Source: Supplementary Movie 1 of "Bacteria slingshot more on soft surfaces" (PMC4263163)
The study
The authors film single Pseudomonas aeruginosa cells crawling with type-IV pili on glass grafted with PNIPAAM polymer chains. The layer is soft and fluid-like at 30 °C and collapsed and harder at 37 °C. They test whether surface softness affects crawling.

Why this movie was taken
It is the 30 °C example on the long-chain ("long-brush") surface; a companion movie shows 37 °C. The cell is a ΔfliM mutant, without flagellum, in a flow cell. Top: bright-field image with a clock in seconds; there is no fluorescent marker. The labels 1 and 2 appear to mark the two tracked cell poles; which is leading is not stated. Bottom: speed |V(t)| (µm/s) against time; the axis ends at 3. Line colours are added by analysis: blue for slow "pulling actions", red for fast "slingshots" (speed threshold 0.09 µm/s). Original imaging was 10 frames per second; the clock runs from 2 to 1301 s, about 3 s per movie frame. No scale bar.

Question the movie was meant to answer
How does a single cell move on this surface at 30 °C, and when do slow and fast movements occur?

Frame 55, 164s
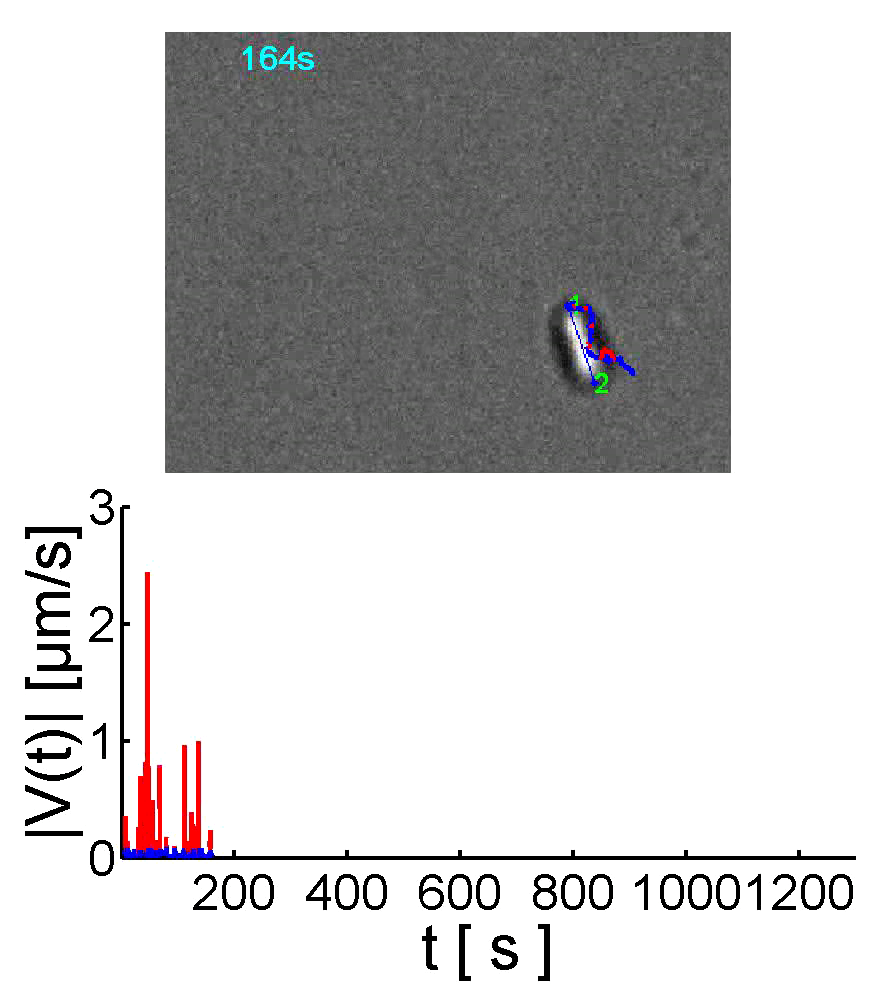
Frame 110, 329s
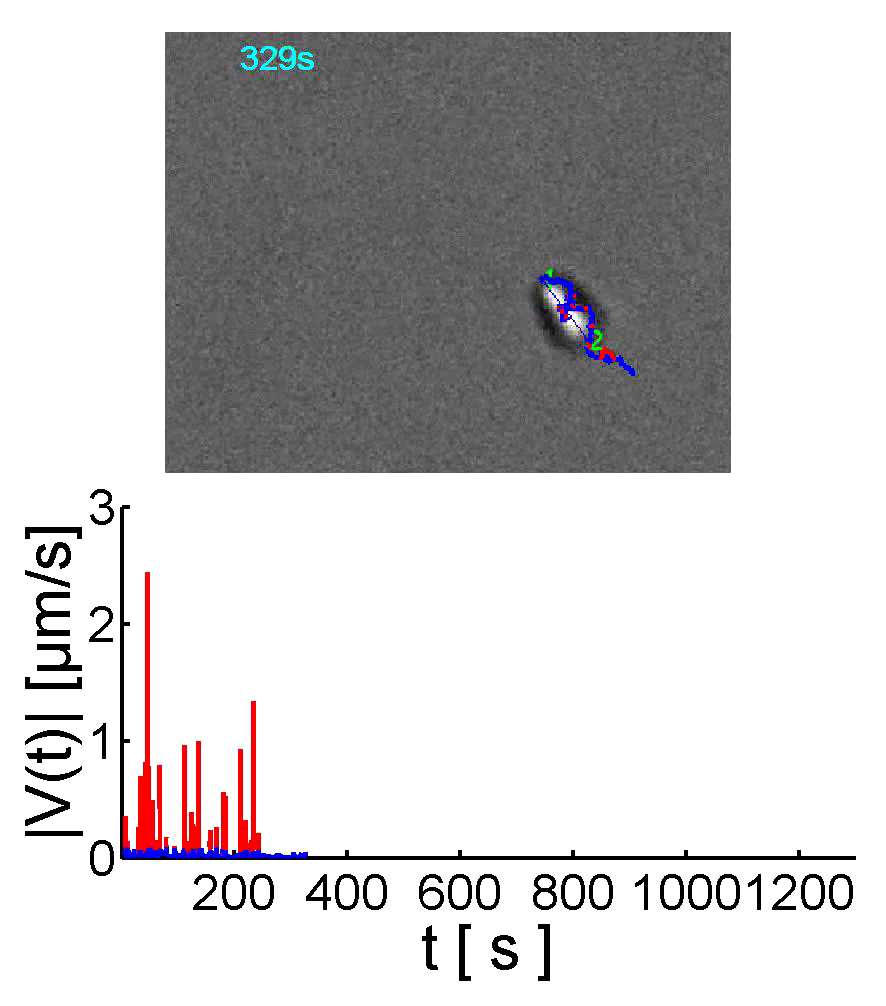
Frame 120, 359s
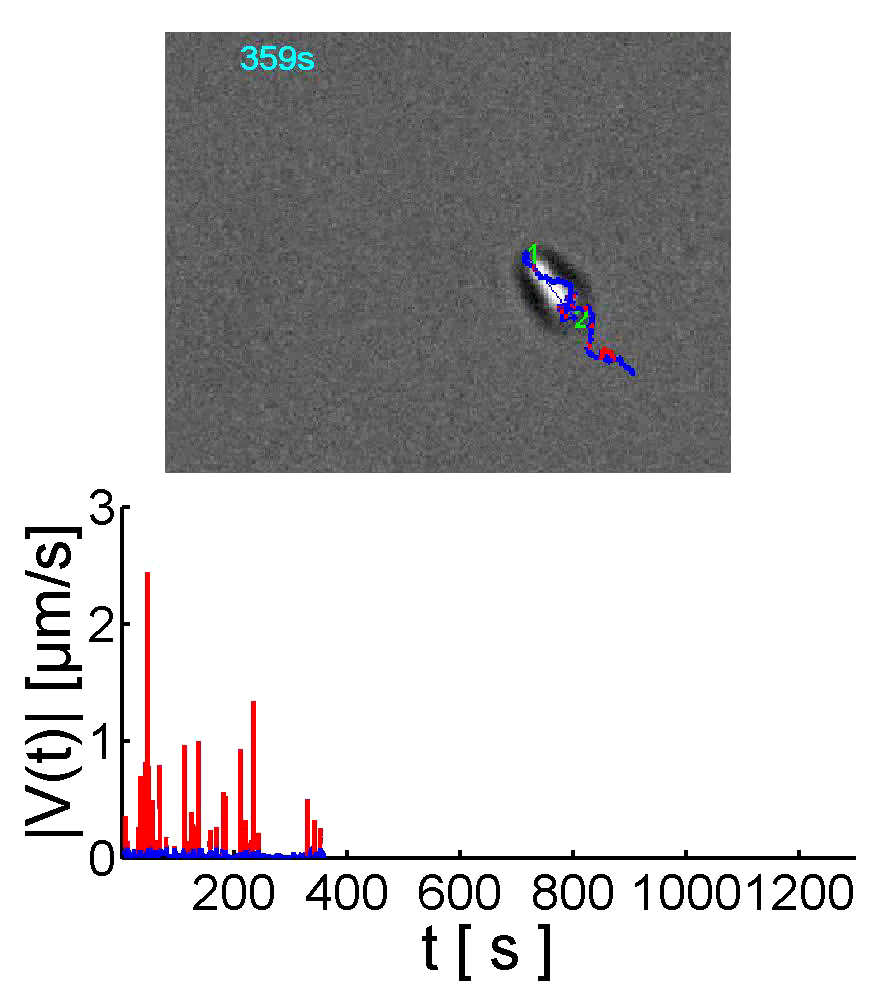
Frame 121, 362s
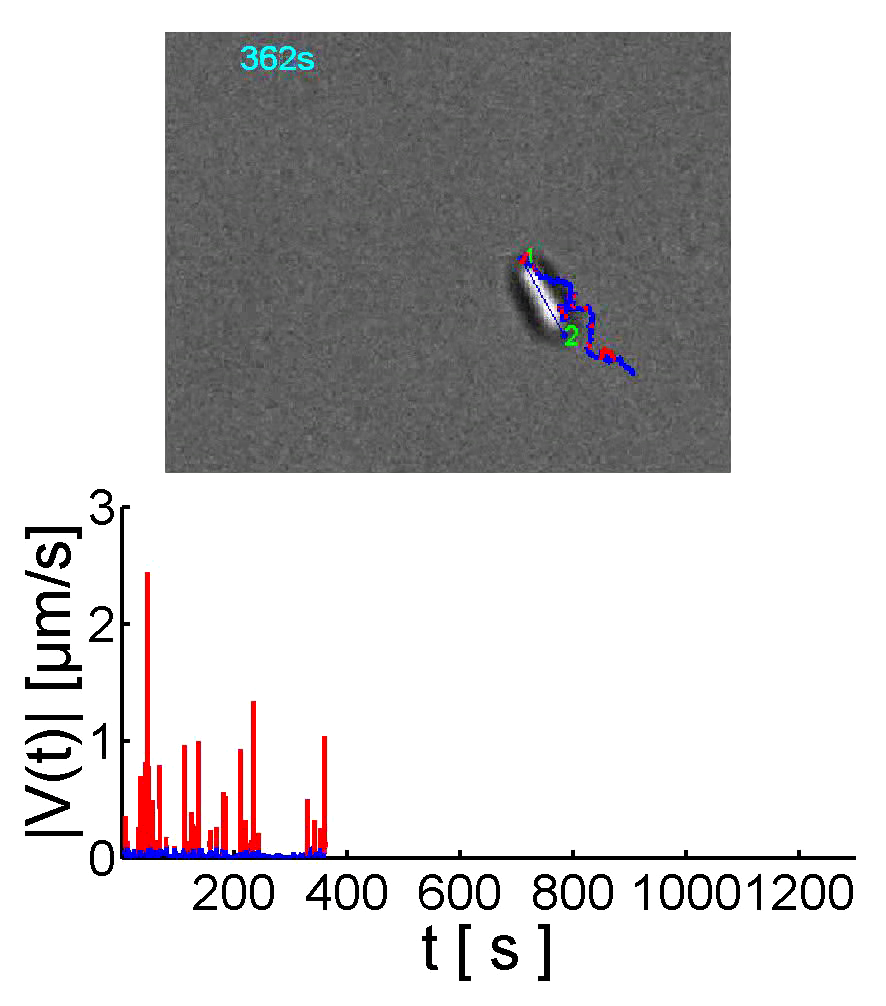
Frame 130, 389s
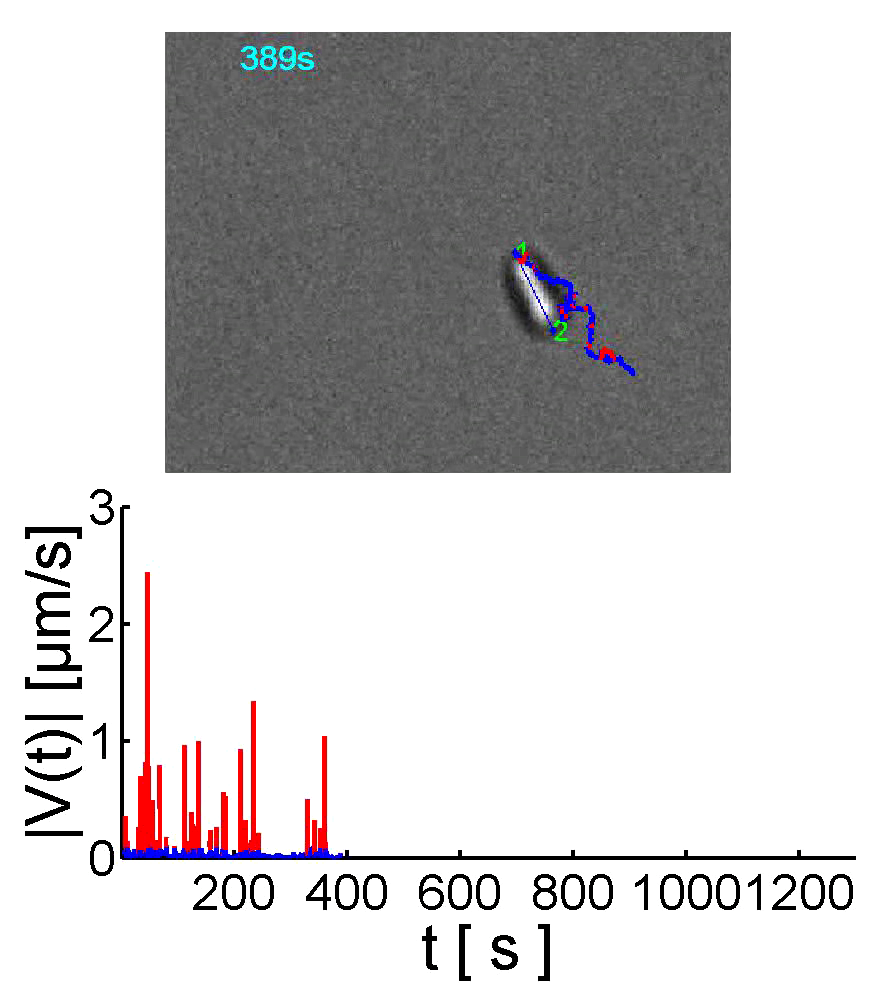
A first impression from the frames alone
The 392 s recoil returns pole 1 to a point it had already occupied, and the cell then slips back into the patch where it dwelt earlier. Seen: the ≥3 µm/s snap at 392 s carries pole 1 back almost along its outbound slow path, ending within roughly 0.1 body length of its position at about 296-302 s, where the path had turned sideways. By about 419-446 s the cell has slipped into the same small knot where it made no net progress from about 164 to 245 s, and it stalls there again. The notes describe a recoil but not the retracing or the second capture. Inference: from about 302 s the cell may have stretched one elastic link (a rear pilus, a polymer-chain tether or secreted polymer) fixed near that patch, and its front grip then failed. Alternatively the patch is stickier, for example from matrix the cell left itself. P. aeruginosa is known from other work to leave Psl trails that bias later movement. Against this: backward motion along a recently pulled line is geometrically likely anyway, and only one cell is available.

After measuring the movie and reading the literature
Crawling bacterium snaps back to where it was
In one filmed cell, one sudden backward snap landed almost exactly on the cell's own earlier path, and after a second small slip it stopped in a pose it had held about three minutes before; whether this is more than the geometry of pulling back along a recent route is untested.

What is untested comes first. The cause needs landing points from many cells at full frame rate, labelled pili, and a Psl stain or mutant; none is available here. The one test I could run, comparing landing points with random rearward jumps, is inconclusive.

What is seen, in one cell: at 392 s, after crawling up and left since about 302 s, the cell snaps back by 0.57 body length. Both labelled poles and the independently segmented cell move together with 4 degrees of turn. Pole 1 lands 0.03 body length from its earlier path and 0.05-0.08 from its place at 296-302 s. The snap follows the reversed travel line to within a degree but is 34 degrees off the body axis; a body-axis recoil would have landed 18 px from the path. A second fast step at about 413 s, not a slow slip as first described, brings the cell to a near standstill until about 470 s, at the upper edge of the earlier knot. The two-pole pose matches that at 227-251 s to 0.05-0.08 body length.

What goes against a wider claim: for this snap alone, 5-23% of random rearward jumps land as close, depending on the cone allowed. Of 9 rearward jumps, 6 land nearer the path than a body-axis jump would, two of them by less than 2 px, and 3 do not. Pooled p is 0.03-0.08, 0.09-0.23 without the 1214 s snap, and changes with the cut. The 890 s event is mainly a rotation; the 1226 s event may be a label jump. After the 1214 s snap the cell moved on within 3 s. The 37 C movie has no returns but too few jumps to test.

The simplest account is opposed pili under tension with the front grip failing. PMC5385500, the nearest paper opened, models slingshots this way. A link attached along the route makes retracing expected. Another elastic link, a sticky self-made patch or chance remain possible. fliM mutants overexpress Psl on solid medium (PMC7314104), while the source paper reports an even brush. No pilus, link or matrix is imaged.

The source paper describes slingshots and plots similar tracks (Figs 1-3) but does not discuss landing points or repeat stalls. Supplementary Figs 1-7 were read by caption only. The slingshot and Psl-trail papers most likely to hold a precedent could not be opened.

Verdict: the observation holds for one snap in one cell, with one correction; the tether and patch readings cannot be decided.

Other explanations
(a) Another elastic link (stretched PNIPAAM chain or secreted polymer) fixed near the 296-302 s point: about 12%. For: pure translation along the outbound line. Against: nothing seen; the long-brush layer is about 175 nm thick with 10-100 s relaxation (Table 1), so storing half a body length of stretch there is unlikely (inference).
(b) Sticky patch, from own matrix or a surface defect: about 8%. For: second stall in the 227-251 s pose; fliM mutants overexpress Psl on solid medium (PMC7314104). Against: brush reported homogeneous; no matrix stain; one revisit only; the stall is at the edge of the knot, not its centre.
(c) Chance: about 10%. For this snap alone, random same-length jumps land as close to the path in 5-9% (rear half-plane), 7-12% (within 60 deg of body axis), 8-12% (within 60 deg of reversed travel) and 17-23% (within 30 deg of it) of trials: not significant alone.
(d) Artefact (stage shift, tracking swap, display): about 2%. Both poles and the raw cell image move together.

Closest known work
Nearest opened: PMC5385500 (passages read): model in which release of one of two antiparallel tensed pili gives a slingshot jump, linked to trapped motion. Same mechanism; the passages read do not measure retracing and stress reorientation. Left as new: one measured case of a near-rotation-free recoil landing on the earlier path off the body axis, then a repeat stall.
PMC4263163 (source, opened): same slingshots and surface; landing points not analysed.
PMC11125545 (opened, passages): twitching model; no return-to-path analysis in the passages read.
PMC13556220 (opened, passages): twitching cells leave Psl trails; no return after a snap in the passages read.
PMC7314104 (opened, passages): flagellar mutants including fliM overexpress Psl on solid medium; plausibility of a matrix patch only.
Jin et al. 2011 (PMC3150923) and Zhao et al. 2013 (PMC4109411): not in the open collection, so either may already report this.

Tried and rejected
First tracker, unconstrained label matching, jumped between places and was discarded; a joint-tracker run gave no output and was rewritten in a check. 890 s as a second retracing recoil: rejected; 72 deg swing, pole 2 shifts 32 px, pole 1 lands 11.7 px off the path. 1226 s: unsafe; labels jump but the segmentation centroid does not, so the pooled p values that include it are softer still. 1214 s: whole-cell slide (centroid 35,18 px) landing on the path (0.0 px), but a body-axis recoil would land within 5.9 px too. My first version misread Table 1 and gave a 10 nm brush height; it is 175 nm. No speed above 3 um/s is quoted because the axis clips, and there is no scale bar.

